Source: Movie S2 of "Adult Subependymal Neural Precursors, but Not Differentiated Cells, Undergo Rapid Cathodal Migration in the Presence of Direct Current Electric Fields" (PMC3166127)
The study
The authors grow neural precursor cells from the subependyma (lining of the lateral ventricles) of adult CD1 mice as neurospheres, plate them in chambers, and use time-lapse imaging to test whether a direct current electric field affects their movement, and whether differentiation state or growth factor signalling matters.

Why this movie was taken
It is the no-field control. Undifferentiated precursors were plated as neurospheres on Matrigel-coated glass for 17 hours with EGF, bFGF and heparin, then filmed with no field applied. Single panel, transmitted light, no fluorescent marker; the paper describes viewing cells with a 5× objective. One image per minute, for 2.5–8 hours (exact length for this movie not given); 1 second of video is 15 minutes of real time. No clock or scale bar is visible in the frames supplied.

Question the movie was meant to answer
How do undifferentiated precursors behave over several hours when no electric field is applied?

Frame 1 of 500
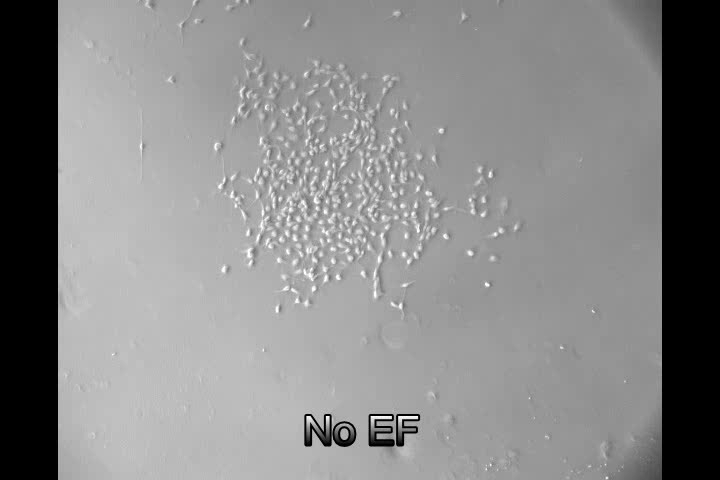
These are neural precursors from the adult mouse subependyma, the stem cell niche lining the lateral ventricles, whose neuroblast progeny normally migrate to the olfactory bulb. EGF and bFGF, with heparin supporting FGF signalling, should keep them undifferentiated and able to divide. Matrigel supplies laminin and other matrix proteins that the cells can grip, probably through integrins, while actin-driven protrusions and contraction of the cell body would provide movement. With no field applied, the movie asks how much they move on their own, and whether that movement has any shared direction.

After 17 hours of plating, what was probably one neurosphere has largely flattened into a loose colony of a few hundred cells, with no compact core left. This suggests that adhesion to the matrix has overcome much of the cell-cell cohesion that held the sphere together. Most cells have small, rounded or oval bodies with short or no visible processes, fitting an undifferentiated state, though shape alone cannot prove it. At the margin some are spindle-shaped or branched, several line up in a short strand, and others sit apart on open matrix. Cells lie outside the colony on several sides, but a single frame cannot show whether they crawled there or simply landed there.

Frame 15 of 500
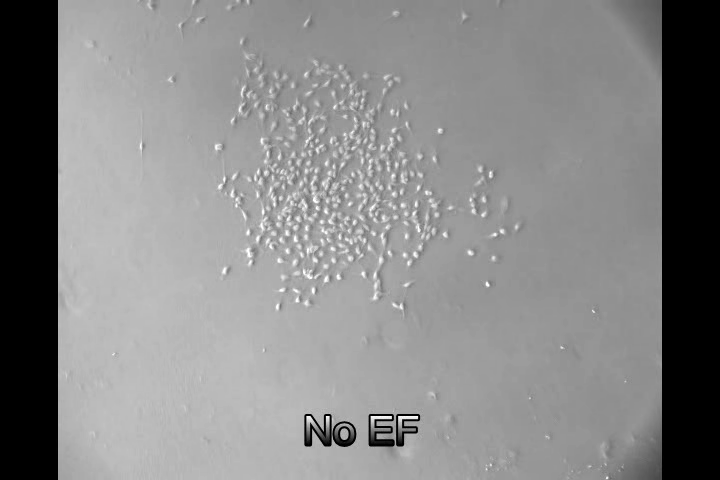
The precursors are already motile without a field, but over these first minutes each shifts by little more than part of a cell body, and neighbours move in different directions. The colony keeps its outline and shows no common drift. This suits cells that extend and retract protrusions locally, probably through actin turnover with integrin grip on the matrix, with no shared cue to align them. In the crowded interior, bodies jostle and change orientation, so contact with neighbours may also limit each step.

At the margin, a cell facing the small outlying group seems to draw in its thin process, while the short strand of aligned cells holds its place. One rounded cell, tethered to the edge by a fine process, becomes broader and squarer. It could be starting to divide, as EGF and bFGF would permit, but two daughters are not yet resolved.

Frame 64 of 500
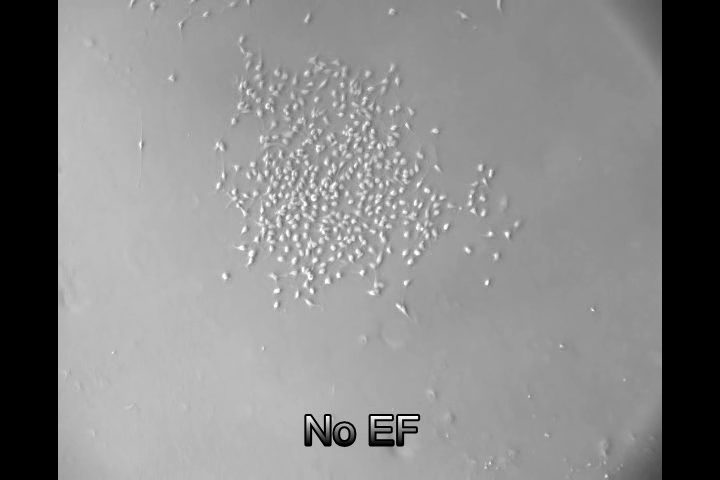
The precursors keep moving without a field, but they mostly rearrange rather than travel. Inside the colony neighbours change places and partly fill some gaps, while the outline barely shifts and the outlying cells each move a short way in different directions. This fits short-lived protrusions pulling each cell briefly one way and then another, with no lasting front-rear polarity.

One precursor very probably divides. The rounded cell that had squared up at the left edge develops a cleft, splits in place into two equal bodies, and both then put out short processes as they respread. Rounding, cleavage and respreading of two daughters fit mitosis and cytokinesis, as EGF and bFGF should permit, although there is no nuclear label.

The strand at the lower margin thins as its cells separate: a few bunch at its outer end, joined to the colony by only a fine process. Nearby, two touching cells align into a spindle that points a process onto open matrix, yet their bodies advance little, so extending a process is not enough to carry a cell away. By contrast, the isolated bipolar cell keeps its long processes and stays put.

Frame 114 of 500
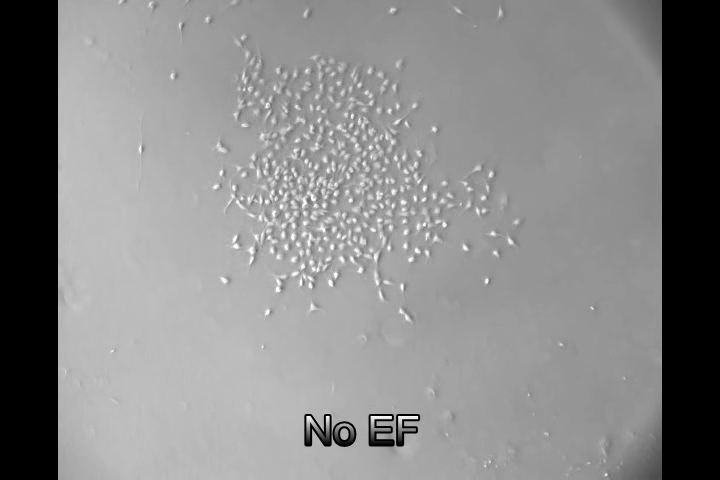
Without a field, the precursors still explore in all directions and gain little ground. Interior cells keep exchanging neighbours, while cells along several parts of the margin elongate or branch, with no common side favoured. Edge cells probably have more free matrix to grip and fewer contacts suppressing protrusion.

A second division very probably occurs in the cluster at the lower margin. A bright, round cell there splits within minutes into two equal, bright bodies, which stay side by side.

The strand on the same margin is reinforced: its fine link to the outer cells thickens, and elongated bodies now lie along it. The cells may be using one another as well as Matrigel for support. Adult neuroblasts migrate in chains in vivo, but this short strand alone does not show that behaviour or a change in fate.

The nearby pair of touching cells has shortened its leading process and advanced about a body length outward, so protrusion can sometimes pull the bodies along. Elsewhere, one left-edge cell rejoins the colony as another below moves away, while the bipolar cell creeps about half a body length along its own axis.

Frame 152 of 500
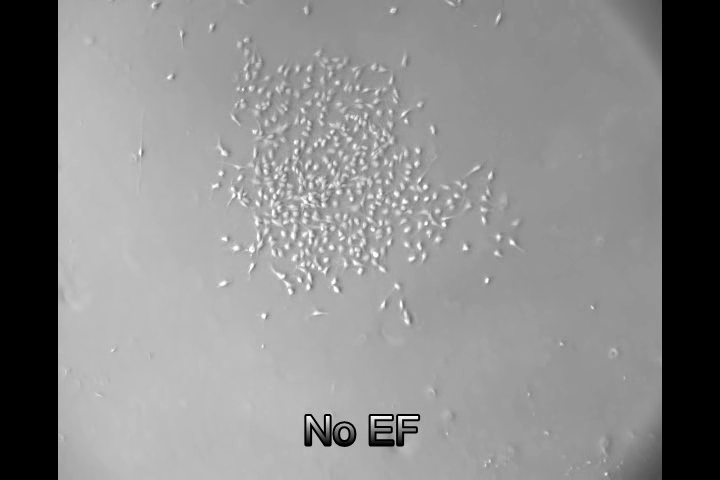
The precursors still show no shared direction, and their contacts keep being made and lost. The strand at the lower margin, reinforced until now, breaks: the link to the colony shortens and then parts. One elongated cell ends up back at the colony edge, while a few cells stay outside as a small, separate group. Probably the cells pulled in opposite directions until a weak contact gave way. This break weakens any comparison with lasting neuroblast chains.

Farther along the margin, two clustered cells with a short process become a longer row pointing outward, so new strands form as old ones fail. The outlying branched cell becomes a flatter spindle but hardly travels, again separating shape change from displacement. The two-lobed pair also makes little further headway, so its earlier advance did not persist.

Inside the colony, neighbours shuffle and the upper part looks slightly looser, with small gaps opening. At the inner end of the broken strand, one cell pulls in its processes and becomes strikingly bright and round, as if entering mitosis. No daughters are visible yet, so retraction alone remains possible.

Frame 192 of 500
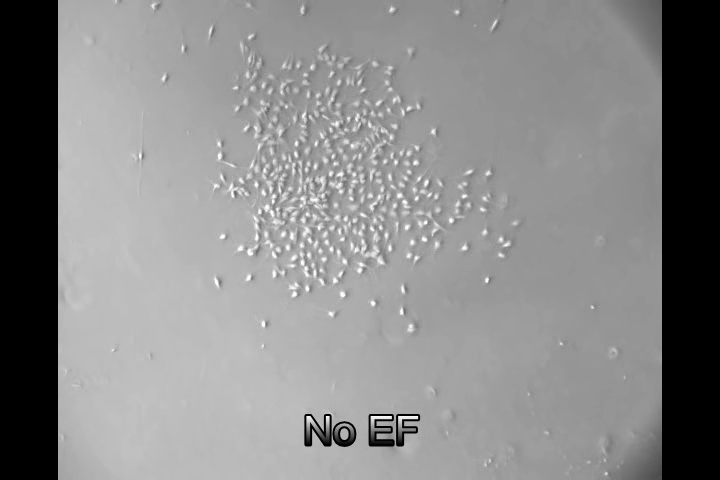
The precursors still wander without a common direction, and many at the margin now pull in their processes and become compact. The row that pointed outward collapses into a short cluster at the colony edge. The flat spindle beyond it rounds up while shifting only about a body length, sideways along the margin. Probably rear and front adhesions are released as actomyosin shortens the cell, so retraction brings a small displacement but not sustained travel.

The separate lower group spreads apart: one cell slips sideways and the outermost moves slightly farther out. Its members are therefore not migrating as a unit. Other outlying cells shift in differing directions, while the long bipolar cell creeps about half a body length along its axis.

The bright, round cell at the lower edge, where the strand had been rooted, abruptly becomes a lobed pair of bright bodies, which then spread and dim among their neighbours. It had been round for about a quarter of an hour, so division is the likeliest reading, though crowding hides the daughters' later paths. Inside the colony, neighbours keep rearranging and the upper part stays loose, but denser patches persist lower down.

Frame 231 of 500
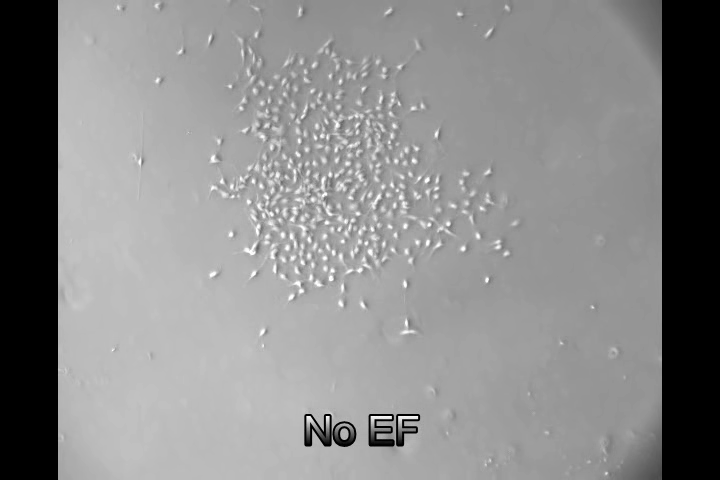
The precursors still move without a shared direction, but several at the margin re-extend after the earlier retraction. This suggests that they cycle between spreading and rounding, with adhesions forming and releasing. Motility is rising rather than fading: over 20 minutes a typical cell now gains about twice the ground it did at the start, though still less than half a body length. A compact cell at the lower left edge spreads into a branched shape, and one off the right margin lengthens without travelling far.

In the separate lower group, the middle cell moves outward by more than a body length to meet the outermost, which flattens and elongates across the line of approach. A thin process now spans the gap back to the inner cell. It may be the mover's trailing process, still attached while its body advanced, or a process from the inner cell. Nearby, one outlier instead returns toward the colony while another slides sideways toward it, so outward movement is not the rule.

Interior cells keep exchanging neighbours, the upper colony remains loose, and the bipolar cell creeps on between its long processes.

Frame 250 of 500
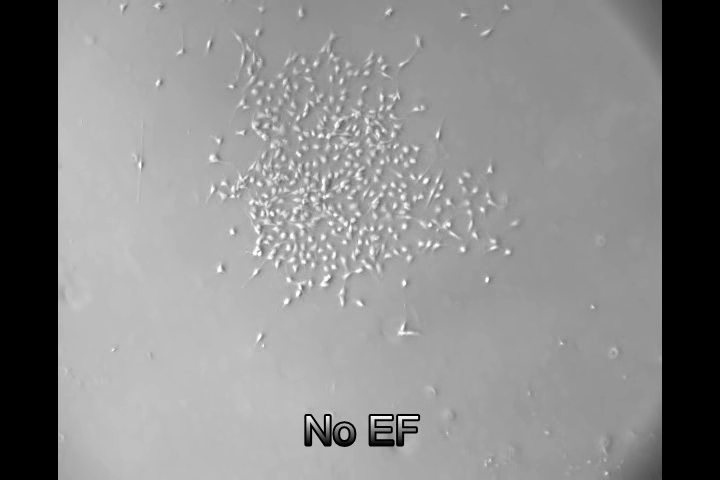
The precursors continue to shift locally without a shared direction, and the recent contact in the separate lower group holds without producing travel. The outer two cells stay together and reorient from a T into a V, while the inner cell barely moves and the thin process between them becomes fainter. Because the inner cell is not pulled along, that link probably carries little sustained tension, though we still cannot tell which cell made it.

Margin cells again move both ways. An outlier at the lower left heads about a body length back toward the colony, and the branched edge cell above it pulls in and becomes more compact. Between them, a spindle-shaped cell lengthens a process away from the colony but hardly advances. On the right, several cells lengthen side by side, perhaps through contact guidance by neighbours, although the alignment is only local.

The bipolar cell slips slightly along its own axis, with both long processes still extended, so it is not completely immobile.

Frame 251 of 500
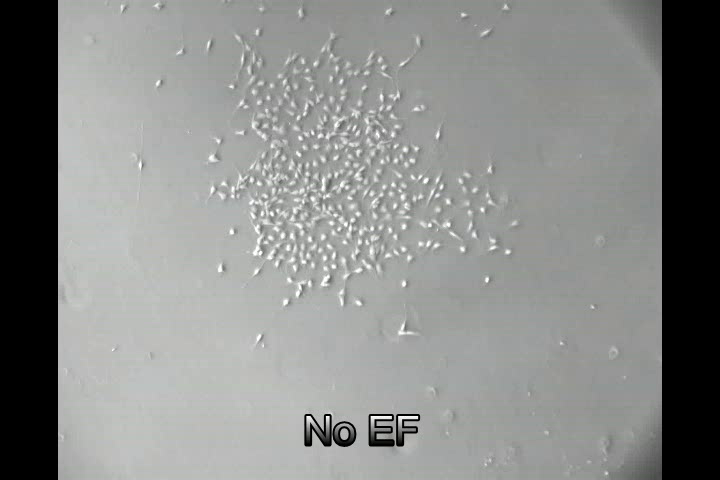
The precursors do not visibly change over this single-frame step, probably about a minute of real time. Colony cells keep the same neighbours, the V-shaped outer pair stays joined, and the bipolar cell keeps both long processes. Fine processes look slightly fainter throughout, but that comes from a general softening of the image, so it is not evidence of retraction.

This stillness helps set the pace of the behaviour. The body-length moves and changes of contact described earlier built up over tens of frames, with no sudden jumps here. That fits adhesions to Matrigel, and probably between cells, that hold for minutes while actin-driven protrusion and contraction slowly shift the body. Such a short step cannot show whether any cell's movement has a lasting direction.

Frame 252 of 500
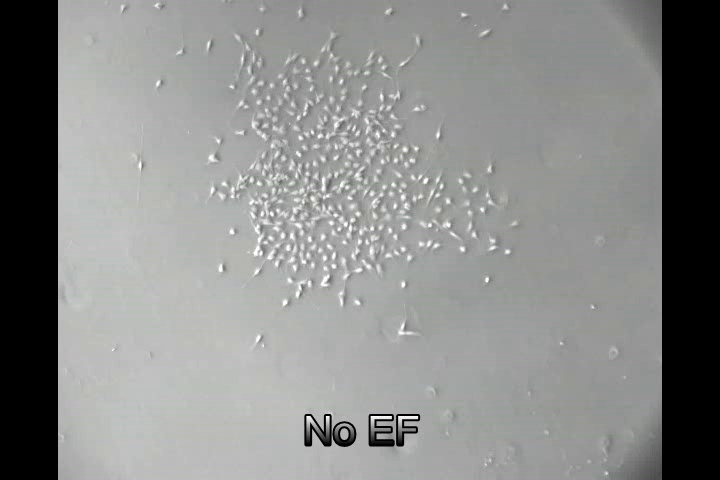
The precursors again show no resolvable movement over this step of about a minute. Neighbours inside the colony keep their places, the branched cell and its outer partner at the lower margin stay linked, the V-shaped pair holds together, and the bipolar cell keeps both long processes. Slight changes in texture among the crowded cells are no larger than the image's own flicker, so they do not show cells changing shape or dividing.

Two quiet minutes in a row do not mean that the cells have stopped. At this magnification, small protrusions could extend and retract unseen while the bodies stay held by their grip on Matrigel. The stillness only supports the slow pace already inferred, and adds nothing about whether movement without a field has a direction.

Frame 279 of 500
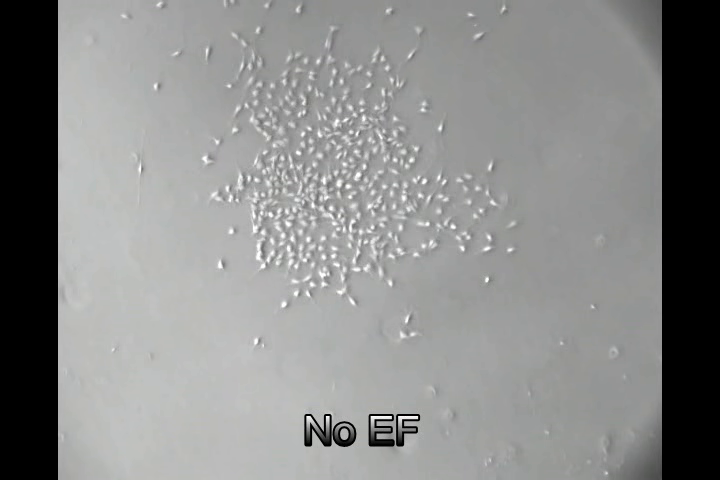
The precursors still move without a shared direction, and on the lower side several now draw closer to the colony. Where extended neighbours reach out from the edge, a lone rounded cell slides back and meets them. The branched cell nearby also shortens its link as it draws nearer, while the spindle-shaped cell at the lower left pulls its outward process in. Protrusion, contact and retraction probably make this local; a shared pull inward is unlikely, since at the upper right a spindle-shaped cell moves outward along a process toward the cell beyond it.

The V-shaped pair opens as the upright cell moves about a body length toward the colony, leaving a gap. The elongated partner left behind now resolves into two bodies, probably the two touching cells that lay there from the start. These adhesions, like those of the earlier strands, were temporary.

Off the upper right margin, two outliers that had come into contact pivot around each other and begin to part. They were separate bodies before they touched, so this is an encounter and not a division. The bipolar cell creeps another half body length along its axis.

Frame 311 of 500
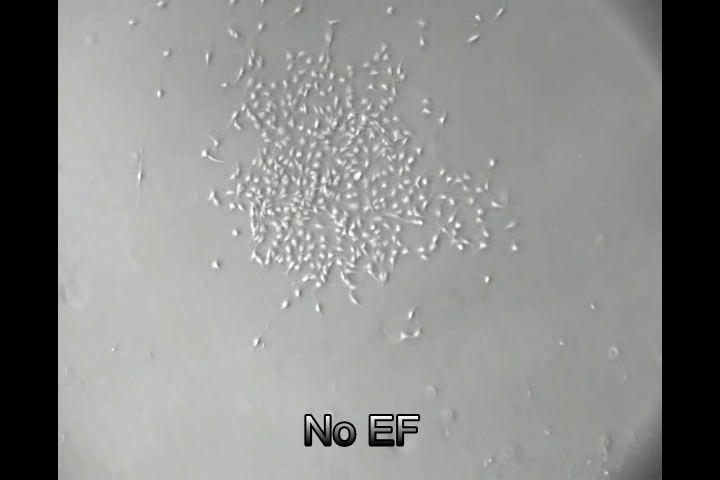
The precursors still move in no shared direction, but a few individuals now travel further. The spindle-shaped cell at the upper right keeps going outward, leaving the colony and closing on the cell beyond it. Its polarity has therefore lasted longer than that of most margin cells, though one such run does not make a trend. The bipolar cell, which had only crept, slides its body nearly a length along its own axis while both long processes stay extended. Probably the processes grip Matrigel while actomyosin shifts the nucleus and body between them.

Other edge cells reach toward the colony: what looks like one branched cell at the left grows a long, thick arm back while its body stays put, and the lower-left outlier now has a fine thread to an edge cell, its maker unclear. Contacts also break, as the outermost cells of the left-hand row come apart from the rest. The two outliers that met off the upper right margin have separated completely, ending a brief contact.

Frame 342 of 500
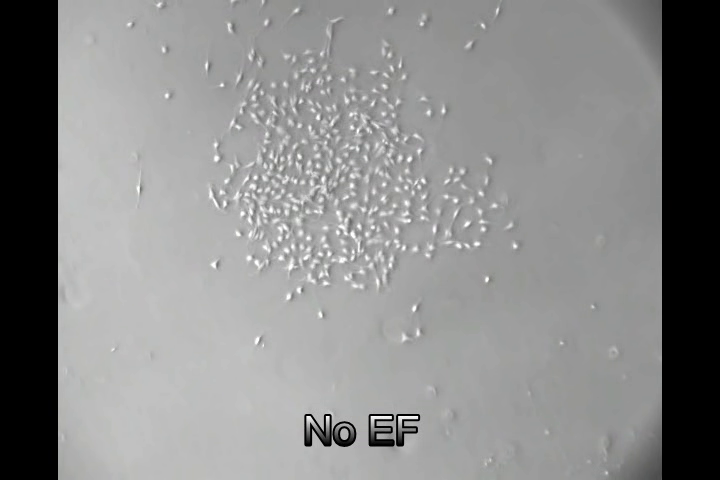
The precursors still share no direction, but several complete moves begun earlier. The spindle-shaped cell that left the upper right margin closes the remaining gap and settles beside the cell beyond it, so its run ends at a neighbour. At the left, the thick arm of the branched cell comes away as a separate, elongated cell that slides back to the colony edge, while the rounded body follows by about a body length. They may have been two overlapping cells or recent daughters; the split alone does not say. The bipolar cell slides more than another body length along its axis.

Other links fail. The lower-left outlier's thread disappears while the cell hardly moves, and a long cell at the lower edge retracts into the colony, yet a neighbour drifts outward. On the right, a gap widens between the colony and its side lobe, while cells below form a loose row across it.

Inside, one large, bright, rounded body soon loses its distinct outline and spreads. It was already two-lobed before this, so two touching cells respreading fits at least as well as division.

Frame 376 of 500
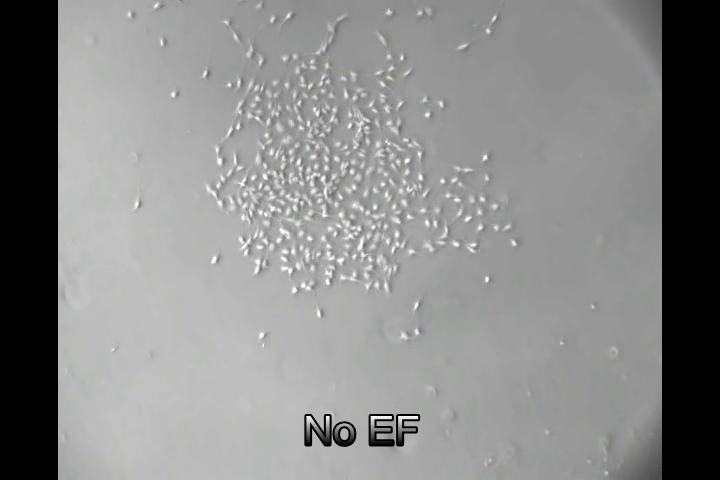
The precursors still show no shared direction, but cells along the upper margin now extend outward in several separate strands. The thin projection there thickens as bodies come to lie along it, a neighbour stretches outward as a spindle, and a formerly compact outlier to its left elongates in line with cells at the edge. Processes probably serve as tracks for following cells, though the strands may prove as temporary as earlier ones.

Retraction continues elsewhere, as two outliers at the lower margin rejoin the colony. At the upper right, by contrast, the cell that ran outward and the neighbour it met stay side by side and edge farther out together. The bipolar cell's body reaches the far end of its run: its leading process is no longer visible while the trailing one remains, as if the body had moved up to its front anchor.

Inside, cells bunch into a small clump in the upper middle, while a clearer band opens across the lower part. Probably changing cell-cell adhesion and traction are redistributing the cells, since the colony as a whole does not drift.

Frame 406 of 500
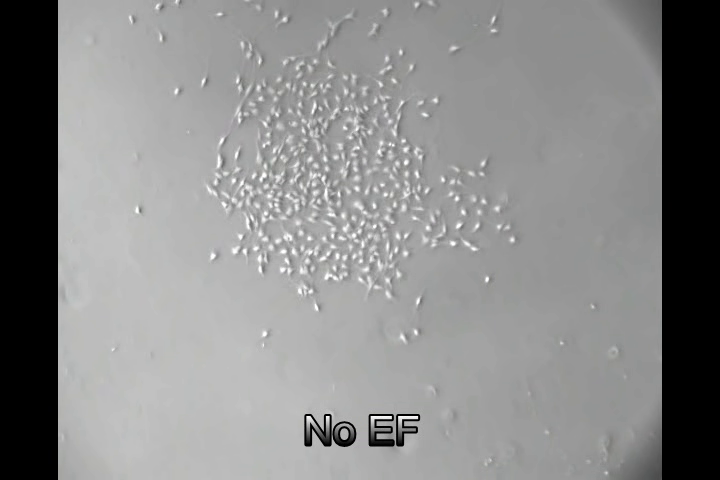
The precursors keep moving without a shared direction, and the upper strands meet different fates. The spindle at the upper margin detaches, moves about a body length outward and shortens into a compact cell, while the elongated outlier to the left is drawn back among the edge cells. The central projection persists, and elongated cells along the upper-left edge join into a longer, smoother strand. Probably contact with neighbours stabilises some extensions while others fail for want of lasting adhesion.

The bipolar cell is now compact, with its trailing process no longer visible and its body only slightly farther along. Rear release after the body catches up would explain this, and it leaves the cell without an obvious axis.

Off the upper right, the cell that once ran outward continues away with its neighbour and reaches the edge of the field, so its outward polarity has not reversed. A different outlier, a spindle farther to the right, moves about a body length toward the colony. Lower down that side, an edge cell stretches a process toward the nearby outliers. Inside, cells gather around a newly opened gap in the upper middle, while the clear lower band partly fills.

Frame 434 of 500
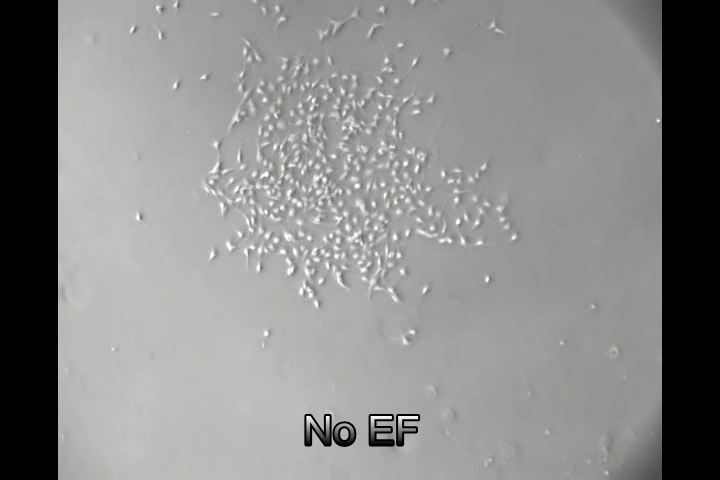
The precursors still share no direction, and contacts again form in some places as they fail in others. The central projection at the upper margin, which had persisted, now loses its base: its lower cells draw outward and swing round, opening a gap to the colony, with at most a fine process still crossing it. The stabilising contact I suggested there was therefore only temporary. The upper-left strand survives, but its bodies space out along a thin link.

On the right, the edge cell's stretched process now nearly meets the outliers, which have themselves shifted slightly inward, so both sides narrow the gap. Below, elongated cells join into a smoother row between the colony and its side lobe, probably supported by one another as well as Matrigel. At the lower side, two outliers come together while a nearby cell slides about a body length obliquely past the colony.

Inside, cells crowd into a denser patch above the clear band. One body there becomes round and bright, perhaps entering mitosis, but no daughters are visible.

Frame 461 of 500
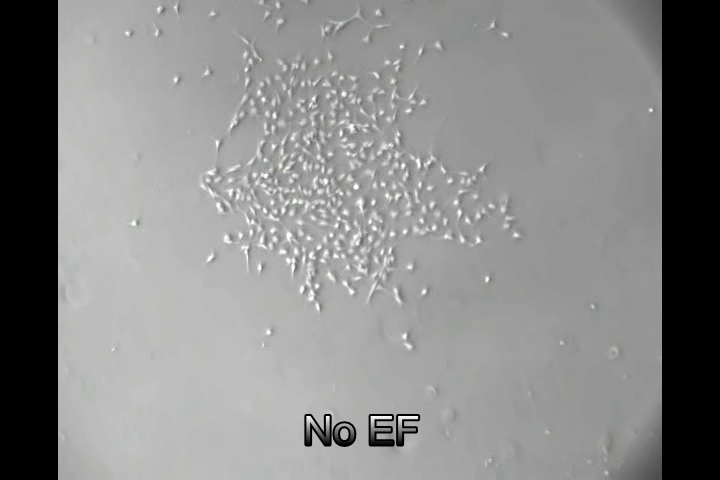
The precursors still share no direction, but several contacts now close at once. On the right, the stretched edge cell and the shifting outliers meet, forming a row across the gap. Cells spread into the neck behind it, so the side lobe partly rejoins the colony, even as the row along its lower side thins to a few cells on a fine link.

On the left, edge cells withdraw from the upper-left strand, opening a clear space behind it, while elongated cells converge on the cluster at its lower end. The strand stays narrow and straight, and the margin behind it curves inward. Both probably reflect tension between adhesive anchor points.

Off the upper right, the outlier that has been moving inward and a spindle-shaped cell reaching out from the colony edge approach each other, again by opposite movements.

Inside, the bright, round cell holds its shape and place throughout, roughly a quarter of an hour, without daughters. Mitosis remains possible, but so does poor attachment or cell death.

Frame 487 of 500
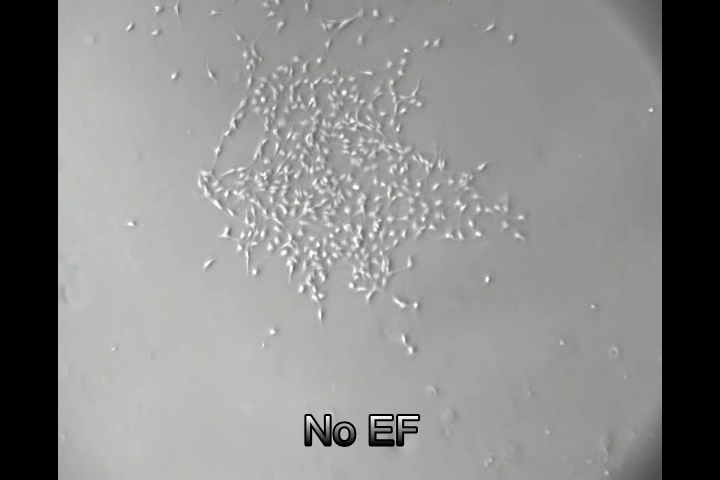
The precursors still share no direction, but the colony becomes more net-like. Elongated cells link into a row along the upper-right shoulder, and others straighten the lower-left edge below the clustered cells. The upper-left strand holds, its bodies strung along a thin link. Probably adhesion and contractile tension draw cells into lines and clear the spaces between them. At the lower margin, a notch deepens as cells bunch to one side of it, while a cell on the other side stretches outward.

Among the outliers, a rounded cell slides across and touches a spindle that turns toward it. Off the upper right, the outlier that moved inward and the cell that reached out from the colony meet side by side and become compact. At the upper left, a branched cell grows a long outward process but barely moves.

The bright, round interior cell, unmoved until now, looks elongated at the end. This could be late division and favours mitosis slightly, but two daughters are not resolved.

